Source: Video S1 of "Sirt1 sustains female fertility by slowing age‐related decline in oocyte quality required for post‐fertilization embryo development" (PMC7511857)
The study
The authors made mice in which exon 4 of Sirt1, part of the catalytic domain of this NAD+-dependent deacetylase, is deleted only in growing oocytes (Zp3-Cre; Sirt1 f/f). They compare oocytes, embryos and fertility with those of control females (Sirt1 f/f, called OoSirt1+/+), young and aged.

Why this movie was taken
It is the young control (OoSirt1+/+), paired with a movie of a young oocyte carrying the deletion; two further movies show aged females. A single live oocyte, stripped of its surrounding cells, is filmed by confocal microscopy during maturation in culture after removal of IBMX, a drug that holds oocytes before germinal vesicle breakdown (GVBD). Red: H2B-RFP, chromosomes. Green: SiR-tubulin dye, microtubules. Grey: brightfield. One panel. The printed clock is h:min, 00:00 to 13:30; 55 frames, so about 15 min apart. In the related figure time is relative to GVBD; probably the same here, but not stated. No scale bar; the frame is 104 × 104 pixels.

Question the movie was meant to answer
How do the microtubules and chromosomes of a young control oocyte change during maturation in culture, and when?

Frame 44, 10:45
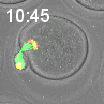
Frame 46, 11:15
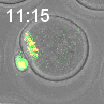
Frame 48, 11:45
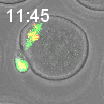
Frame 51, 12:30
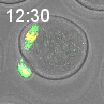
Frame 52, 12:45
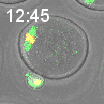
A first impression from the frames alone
The two halves of one spindle meet opposite fates: the egg's microtubules disassemble within about 15 minutes while the polar body keeps a dense array for two hours. Seen: at 10:45 two SiR-tubulin fans meet at a thin waist. By 11:00 the egg's fan has mostly gone and a looser, speckled meiosis II array grows among its chromosomes. The polar body's array stays dense and fills most of it until 12:30–12:45. Established: eggs raise CDK1 activity again to enter meiosis II, and high CDK1 favours dynamic microtubules. Inference: the cytoplasm on the two sides of the neck has separated into different states by 11:00, perhaps because the polar body fails to restore CDK1 and so keeps telophase-like stable microtubules. The split would then time functional isolation of the polar body, even if a membrane link remains. Dye concentrated in a small compartment is a rival explanation.

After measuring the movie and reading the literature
Egg rebuilds its spindle; polar body stays bright
In one filmed mouse egg finishing its first division, the egg's half of the old spindle thins in a single 15-minute step and is rebuilt into the next spindle, while the half in the small polar body stays brightly labelled until the polar body bursts; the cause is untested.

The tests that would decide the cause cannot be run on these movies: no CDK1 reporter, turnover measurement, non-taxane tubulin label or exchange assay exists. What follows concerns the pattern.

When a mouse oocyte ends meiosis I, one spindle runs through a narrow neck from egg to first polar body. The egg must then build a second spindle without an interphase. The first reader saw the two halves behave differently and proposed that the polar body fails to restore CDK1.

In this oocyte the difference is real, but the wording needs correcting. Between 10:45 and 11:00 the egg half thins: mean green 89 to 59, saturated fraction 0.55 to 0.17. The polar-body half barely changes (91 to 93; 0.77 to 0.69). Yet green area in the egg rises from 133 to 158 and 194 pixels as microtubules spread among the chromosomes. This is reorganisation, with density regained by 12:00-12:15. Ooplasm specks are constant, so a gain change is not the cause.

The polar-body array does not simply last two hours. Its mean green declines slowly, and between 12:45 and 13:00 its brightfield outline disappears and green collapses while chromatin remains: the polar body burst.

The full asymmetry was measured in 1 of 4 movies. In S2 both halves thin, the egg more, and the egg is later the brighter. In S4 only the state after separation was measured, and it agrees in direction. In S3 the two overlap and are equal once separable. A bright polar body is seen in 4 of 4 movies, in both genotypes.

The best explanation is ordinary: the egg re-enters M phase and remodels its half, leaving a dense remnant in a tiny cell. Cdk1 inhibition leaves a persistent central spindle between egg and polar body (PMC4418673), which makes a role for CDK1 in the egg reasonable but says nothing direct about the polar body. Evidence against low CDK1 there includes compact chromatin, the S3 spindle-like array and the S2 thinning. Clipped display, a taxane-like dye and small volume could produce much of the contrast; in S4 green nearly fills the polar body.

Isolation at 11:00 is not shown: green specks still line the neck, and published data suggest abscission after the meiosis II spindle forms (PMC10654508). That paper already describes egg/polar-body midzone asymmetry with the same dye.

The source paper displays bright polar bodies in Figs 2c and 5d without comment in the passages read. What remains new is one oocyte's timing.

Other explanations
1. Small volume, dye accumulation, projection and clipping make the polar body look dense whatever its turnover. For: 0.52-0.77 of its pixels are clipped through 12:30; S4 polar-body green grows from 133 to 285 px and nearly fills the body. Against as sole cause: S2 and parts of the main polar body are unfilled, so not simply cytosolic dye. Contributes, about 60%; sole cause, about 25%.
2. The polar body also remodels, unresolved here. For: S2 drop, S3 spindle-like shape, compact chromatin. Against: no bipolar polar-body array resolved in main, S2 or S4. About 35%.
3. Low polar-body CDK1 keeps stable telophase-like microtubules (first reader). Compatible, untested. About 25%.
4. A sick polar body: lysis at 13:00 in 1 of 4. It may affect the last main frames; the other 3 do not lyse. About 10% as main cause.
5. Focus or gain artefact. Ooplasm specks and polar-body signal are stable while the egg half drops; local focus change in the rotating egg spindle is not fully excluded. About 5-10%.
6. The cytoplasms are isolated by 11:00. Against: green specks still line the neck at 11:00, and the published data suggest abscission after the meiosis II spindle forms. Exchange could still be limited earlier; not tested.

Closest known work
Nearest opened: PMC10654508. Mouse oocytes with SiR-tubulin from anaphase I to metaphase II. Same: egg and polar-body sides of the telophase I midzone differ (ball and socket, EB3 movements); the meiosis II spindle forms by about 3 h; midbody arms persist at metaphase II; the cap bounds newly made proteins. Left as new here: only that, in one oocyte, the egg half thins in 15 min while the polar-body half stays bright. The passages read do not time the polar-body half.
PMC4418673 (opened), same laboratory: nicotinamide or Cdk1 inhibition leaves a persistent central spindle. Same: ties clearance to meiosis II entry. Differs: whole-egg drug treatment, fixed cells, compartments not compared.
PMC6168559 (opened), same laboratory and dye: anaphase dimensions agree with MAP7-GFP; the passages read do not cover the later polar body.
Search results only, not opened: PMC4963123 (RGS2 and tubulin in spindle and polar body), PMC4662447 (Mastl and Cdk1), PMC3179692.

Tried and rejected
Frame-wide gain loss or bleaching: rejected. 'Egg microtubules vanish': rejected, area rises 133 to 158 px as density falls. 'The polar-body array lasts two hours and then disassembles': rejected, the body lyses between 12:45 and 13:00. Visible Sirt1 dependence: no sign, bright polar bodies in both genotypes, but only two oocytes each on film. Purely cytosolic dye: disfavoured by unfilled parts of the S2 polar body. My own earlier reading that S4 shows the drop most clearly: withdrawn, only its state after separation was measured. True polar-body decay: not measurable, pixels clipped. S2 polar-body values at 15:00-15:15 include stray pixels from the segmentation and were not used.

